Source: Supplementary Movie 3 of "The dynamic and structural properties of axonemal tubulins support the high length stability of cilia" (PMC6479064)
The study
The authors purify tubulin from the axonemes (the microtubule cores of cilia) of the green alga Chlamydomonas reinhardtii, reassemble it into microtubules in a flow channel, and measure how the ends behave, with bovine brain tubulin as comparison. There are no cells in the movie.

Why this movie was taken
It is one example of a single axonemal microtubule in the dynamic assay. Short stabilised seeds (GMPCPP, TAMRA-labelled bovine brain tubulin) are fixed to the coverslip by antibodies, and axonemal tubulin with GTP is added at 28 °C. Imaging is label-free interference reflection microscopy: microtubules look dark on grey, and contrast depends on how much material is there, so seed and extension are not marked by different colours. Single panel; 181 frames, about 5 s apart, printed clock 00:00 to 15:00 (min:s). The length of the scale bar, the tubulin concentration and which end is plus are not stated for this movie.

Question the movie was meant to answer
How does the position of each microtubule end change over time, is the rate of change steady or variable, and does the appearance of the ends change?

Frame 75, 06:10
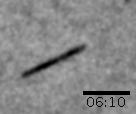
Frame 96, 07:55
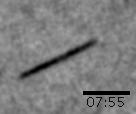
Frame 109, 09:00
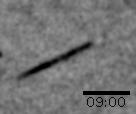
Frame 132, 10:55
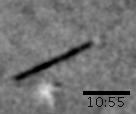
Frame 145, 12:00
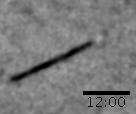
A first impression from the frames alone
Sudden partial loss of contrast without shortening, then refilling from the shaft side outward. Seen: between 08:50 and 08:55 the last quarter scale bar pales, including lattice that was dark before, while the faint outer limit stays. It is dark and blunt again by 10:40-10:55. Known: contrast depends on both mass and height. Inference: this could be a partial catastrophe in which some protofilaments peel back and the survivors template their regrowth, so the end repairs itself without losing length. Lifting of the stretch is the main rival. If it is mass loss, it is an intermediate between growth and catastrophe that length tracking would miss.

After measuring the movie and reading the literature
Microtubule end thins, then refills, without shortening
Once in this movie, the slower end of one microtubule built from algal tubulin suddenly lost about a fifth of its image contrast over roughly half a micron while its faint outermost tip stayed in place, and the pale stretch darkened again from the shaft outward within about a minute and a half, which fits, but does not prove, the loss and regrowth of a few of its strands.

A microtubule is a tube of about 13 strands, the protofilaments. In ordinary catastrophe they all fall apart and the tube shortens. Did only some do so at the slower end of this microtubule? The test that would decide, fluorescence to separate mass from height, does not exist for it, and the loss is too fast at 5 s per frame to see a front moving inward. Strand loss is therefore inferred.

The observation, one event, holds. Between frames 107 and 108 contrast fell 19-21% over about 0.57 um of dark lattice, with no change further in. The drop exceeds every interior window and, in a harder comparison, every other time just behind the same end, where the largest drop was 10 against 17.5. The faint outermost tip did not move, though denser contours briefly retreated.

Recovery was staggered. Within the pale stretch the inner part reached half recovery at frame 116 and the outer at 121, in that order in 99% of resamples; a single simultaneous recovery fits worse. Neighbouring positions are ordered less surely, and the innermost position does not come first. The implied front, 0.6-1.1 um/min, outruns the tip's 0.03-0.23.

The best reading is that a few strands were lost and regrew along survivors; the lost length fits the paper's shrinkage rate. Height change is the main rival. A lifted free end should fade most at its tip, and here the tip did not fade, but an arch between two contacts remains possible.

Elsewhere, inner paling with a held tip appears in 2 of 5 movies opened. Movie 5 also refills outward; Movie 4 pales by the same fraction, but ordered refill was not shown. In Movie 6 the tip itself retreated. Among 4 bovine microtubules none paled behind a held tip; one had a small late drop strongest at the tip.

The mechanism is the authors' own: they write that dim regions after catastrophe suggest only some protofilaments were lost and that survivors template recovery. Fig. 4d is this movie's kymograph and shows the pale notch, with arrows only at the other end. Repair of incomplete plus ends is known with CLASP. What is left is one measured example at the end the paper's rule would call minus, with about 10% error per microtubule, where it says catastrophes were rarely detected.

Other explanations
(1) Height change, about 0.2. For: contrast depends on height, no fluorescence to exclude it. Against: a lifted free end should pale most at its outermost part, yet outer bins did not change and the drop peaks inside; the bovine drop did pale most at the tip; lateral jitter and width did not change; one simultaneous recovery fits worse than a staggered one. An arch between a stuck tip and the shaft, settling from the shaft side, is not excluded.
(2) Bright particle or background patch over the stretch, about 0.05. Against: on-axis, unchanged cross-profile, lasts about 9-13 frames. For: bright spots sit beside the other tip and cross the field.
(3) Focus, display scaling or saturation, about 0.03. Against: shaft changes about 3%.
(4) Ordinary tapered growth with no loss, about 0.02: explains the faint taper before the event, not the 20% fall in already dark lattice.

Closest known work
PMC6479064 (source, opened): nearest. Same mechanism, tubulin and assay; this event is plotted in Fig. 4d but not marked or measured, and the partial catastrophes described are not assigned to the minus end. PMC6035287 (Aher 2018, opened in passages): incomplete plus ends with lagging strands, lower tubulin intensity between leading and lagging comets, CLASP2 promoting recovery into complete tubes (citing Doodhi 2016, not opened); same refilling from behind, but plus ends, EB3/CLASP2, and stalled rather than lost strands. PMC8713758 (opened in passages): split comets with stabilising drugs; no label-free partial loss in those passages. PMC9064298 (abstract opening only): IRM growth fluctuations. Left as new: one measured example at the slower, presumed minus, end with its loss length and refill timing.

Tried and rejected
Inward loss front: not resolved, the drop takes one to two frames. Lateral jitter and width as a sign of lifting: no change. My first count of 3 of 5 movies was too generous: in Movie 6 the tip retreated. An automatic search for paling with a held tip also flagged frames just before full catastrophes in the bovine movie, so its raw hits are not a count; the one hit without a following catastrophe was inspected and differs. My earlier 'five times faster' refill is withdrawn; the pale bins alone give about three times the tip's speed at that time. First tip-speed fit failed on missing values and was rerun. Searches gave no separate report of minus-end partial loss among the titles and abstracts returned.

